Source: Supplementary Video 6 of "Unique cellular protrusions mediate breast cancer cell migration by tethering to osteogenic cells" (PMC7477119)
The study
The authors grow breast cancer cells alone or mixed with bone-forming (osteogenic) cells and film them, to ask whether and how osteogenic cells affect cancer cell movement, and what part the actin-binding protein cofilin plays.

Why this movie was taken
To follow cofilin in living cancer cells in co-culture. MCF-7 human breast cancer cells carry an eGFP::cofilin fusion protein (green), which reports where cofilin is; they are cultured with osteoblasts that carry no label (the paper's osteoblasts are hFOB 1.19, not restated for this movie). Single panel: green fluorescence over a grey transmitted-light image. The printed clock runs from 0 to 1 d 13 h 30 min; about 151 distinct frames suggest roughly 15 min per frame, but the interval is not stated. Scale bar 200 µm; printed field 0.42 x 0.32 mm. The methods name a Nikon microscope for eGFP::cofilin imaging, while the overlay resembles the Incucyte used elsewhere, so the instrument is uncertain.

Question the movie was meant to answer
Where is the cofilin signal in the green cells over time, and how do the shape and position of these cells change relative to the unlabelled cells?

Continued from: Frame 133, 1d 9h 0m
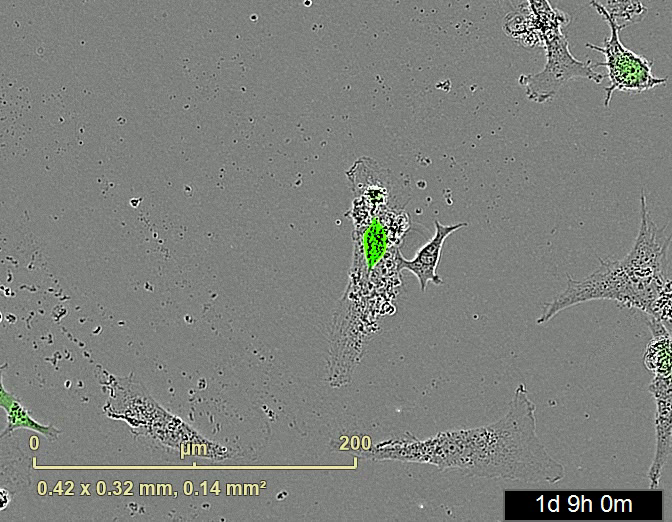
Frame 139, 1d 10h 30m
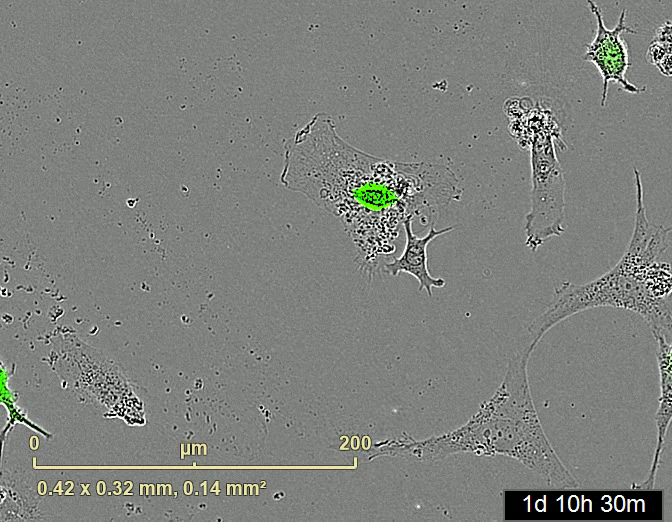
The broad unlabelled cell commits to its new front, widening it into a two-lobed sheet while its former front, now the tail, withdraws about 65 µm. The first cofilin-labelled cell rides some 30 µm with it, rounds by 9.75–10 h after one day, then by 10.5 h becomes a two-pointed lens turned crosswise, along the sheet's wide axis. Realignment with its carrier supports mechanical coupling; cofilin still shows no clear front enrichment. The blebbing ball loses its weak signal by 9.5 h and merges with the carrier's granular mass, so it flattens, breaks up or is overgrown rather than respreading.

The long unlabelled cell reverses: its former rear process leaves the star-shaped cell and leads steadily at roughly 1 µm/min. The opposite end releases after 10.25 h, and the blistered remnant lurches about 25 µm.

The probable daughters separate further, to about 140 µm; one joins a spread cell by 10 h, and their concave margins suggest tension.

The edge ball respreads as a labelled spindle, making lethal injury unlikely. The second labelled cell's process thins and branches while signal intensifies nearer its body, possibly through thickening.

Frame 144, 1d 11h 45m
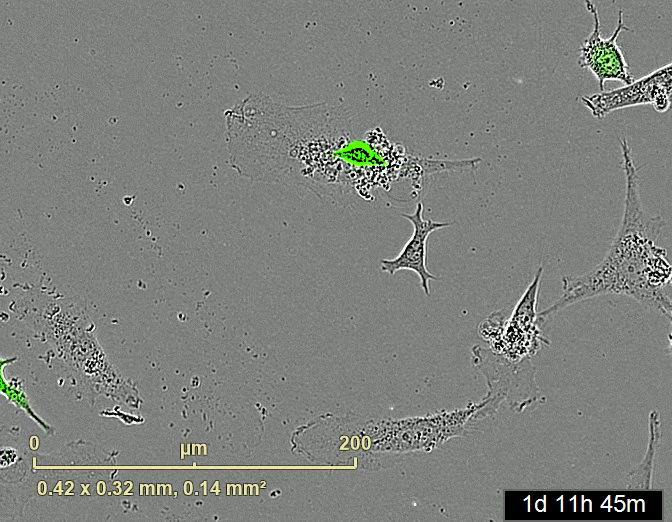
The broad unlabelled cell resolves its two-lobed sheet into one direction: one lobe advances about 35 µm while the other narrows into a tail by 11.25 h after one day, and its granular mass pulls clear of the anchored triangular cell. The first cofilin-labelled cell rides about 27 µm and stays two-pointed along the carrier's new front-to-tail axis, again suggesting coupling. Cofilin fills it without clear front enrichment.

The long unlabelled cell fans a sheet that meets the spread cell and its neighbour, one of the probable daughters, around 10.75–11 h, yet keeps going, hauling the blistered remnant about 135 µm. That daughter loses its link to the spread cell, retracts its tail by 11.5 h and fans about 50 µm toward its probable sister. Contact with the newcomer may have repolarised it, or released tension did.

The labelled edge spindle leaves view after 11 h. The second labelled cell's branches resolve into one tapering process, still filled with signal. Near the star-shaped cell, the unlabelled edge ball gives way to a spreading cell that reaches it, probably another recovery.

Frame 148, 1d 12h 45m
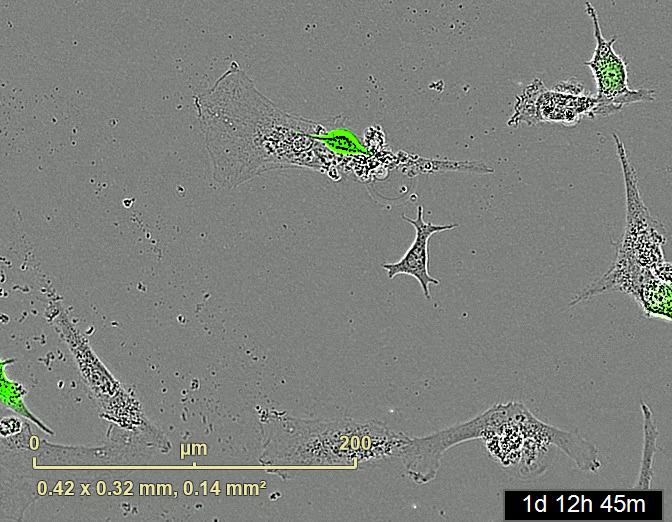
The broad unlabelled cell now stretches more than it travels. Its sheet refans and advances about 18 µm while its tail tip stays put or creeps slightly backward, so rear adhesions probably hold it against the front's pull. The first cofilin-labelled cell slows with it, to about 12 µm in the hour. It remains two-pointed along the same axis, cofilin filling it without clear front enrichment, which again fits carriage.

The long unlabelled cell shows the opposite balance: its tail draws out thin, then recoils 50–60 µm after 12.5 h. It ends arched between two spread ends, one touching or overlapping a probable daughter, with the blistered remnant carried about 70 µm. The probable daughters polarise toward each other, narrowing their gap from about 95 to 60 µm; attraction or chance could explain this.

A compact unlabelled cell crawls past the star-shaped cell, advancing about 45 µm before it withdraws its rear by 12.75 h. A granular, weakly labelled cell enters against the spread cell, possibly the departed edge spindle. The second labelled cell barely moves.

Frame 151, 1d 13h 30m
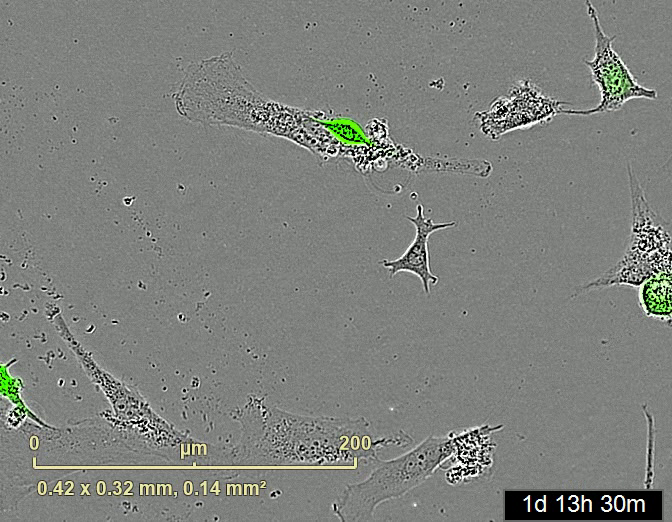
The broad unlabelled cell remains caught between front and rear: its sheet loses its wide lower flank by 13 h after one day, then creeps only about 12 µm as a narrower ruffling front. The tail tip stays put and swells into a blunt end, possibly regaining protrusive activity. The first cofilin-labelled cell stalls with it, shifting only about 6 µm sideways. It is still two-pointed and filled with cofilin without clear front enrichment, so carriage remains the best explanation, although whole-cell signal cannot exclude locally active cofilin.

The long unlabelled cell retracts its far arm by 13 h and sends its opposite end forward roughly 50 µm, dragging the blistered remnant about 25 µm. The probable daughters halve their gap to about 30 µm, strengthening the case for attraction.

The weakly labelled cell beside the spread cell rounds up by 13.5 h; mitosis or detachment could explain this. The compact cell crawls on but stays linked to the star-shaped cell by a thin strand, so its rear release was incomplete.

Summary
Cofilin severs and recycles actin filaments, which helps protrusions turn over. Here a few eGFP::cofilin MCF-7 cells share a sparse culture with unlabelled cells, presumably osteoblasts. The clearest labelled cell starts round and spreads after about 2.5 h. By 7 h a strand links it to an unlabelled neighbour that is crawling away. From about 10.5 h cofilin signal along the strand is broken into bands, and the farthest one lies over the neighbour and moves with it. The cell's body then runs along the strand in bursts (11–12.75 h and 18–19.5 h), probably by releasing its rear and shortening the strand, and it reaches the neighbour by 19.5–20.5 h. It rounds at about 23 h. From about 1 d 0 h it is probably carried by a broad unlabelled cell, moving, turning and stalling with it until 1 d 13 h 30 min. During carriage it alternates between round and two-pointed forms, often aligned with its carrier. A second labelled cell fans and retracts repeatedly near a granular unlabelled cell (17–22 h). Unlabelled cells crawl by fanning lamellae and recoiling tails. The granular one probably divided: it rounds by 1 d 0 h, is cleft at 1 d 0 h 15 min, and its likely daughters part by 1 d 2 h 30 min.

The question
The movie answers this partly. Cofilin signal fills the labelled cell body whether it is round (0 h), lens-shaped (17 h 45 min), oval (1 d 7 h 45 min) or two-pointed (1 d 13 h 30 min), with no clear front enrichment. Along the strand it is uneven: bands of 7–30 µm, nearly as bright as the body, are separated by stretches with almost no signal, and one persists over the neighbour until about 21 h 45 min. At 17 h 45 min signal fades toward the second cell's leading edge, which is probably thinner. Position changes first along the strand toward an unlabelled cell, then with the carrier (1 d 2 h 30 min to the end). Saturation, cell thickness and resolution could hide or mimic local redistribution. In this study's cancer-cell-only movie, MCF-7 cells advance little in two days, which fits carriage, but that is a denser culture with another label. With so few labelled cells, this movie alone cannot show that osteoblasts cause these changes, or whether cofilin is active.

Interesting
1. An unlabelled cell appears to carry a cancer cell for more than 12 h. Tracking could mistake such carriage for cancer cell motility. I am fairly confident of the coupled movement, less so of the attachment. Confocal imaging with both cell types labelled, plus cadherin or integrin blockade, would test it.

2. The first labelled cell moves in bursts along a strand that carries cofilin bands and seems to end on its neighbour. The strand could act as a tether that guides cancer cells to stromal cells. The bands are clear; whether they mark cofilin-rich actin is not, since another movie of this study shows similar patchy swellings in a strand from MCF-7 cells carrying a different label. Imaging eGFP::cofilin beside a free cytoplasmic dye and an actin marker would separate enrichment from thickness. Laser cutting should show recoil if the strand bears tension.

3. An unlabelled cell blebs at 16 h 45 min and respreads as a spindle by 17 h 45 min, so blebbing here need not mean death. That recovery is clear. Two others, which collapse at 8 h 45 min and 22 h 45 min, instead grow blisters and are later moved about as cargo. Live caspase and membrane-integrity reporters, with ROCK inhibition, would separate contraction from injury.

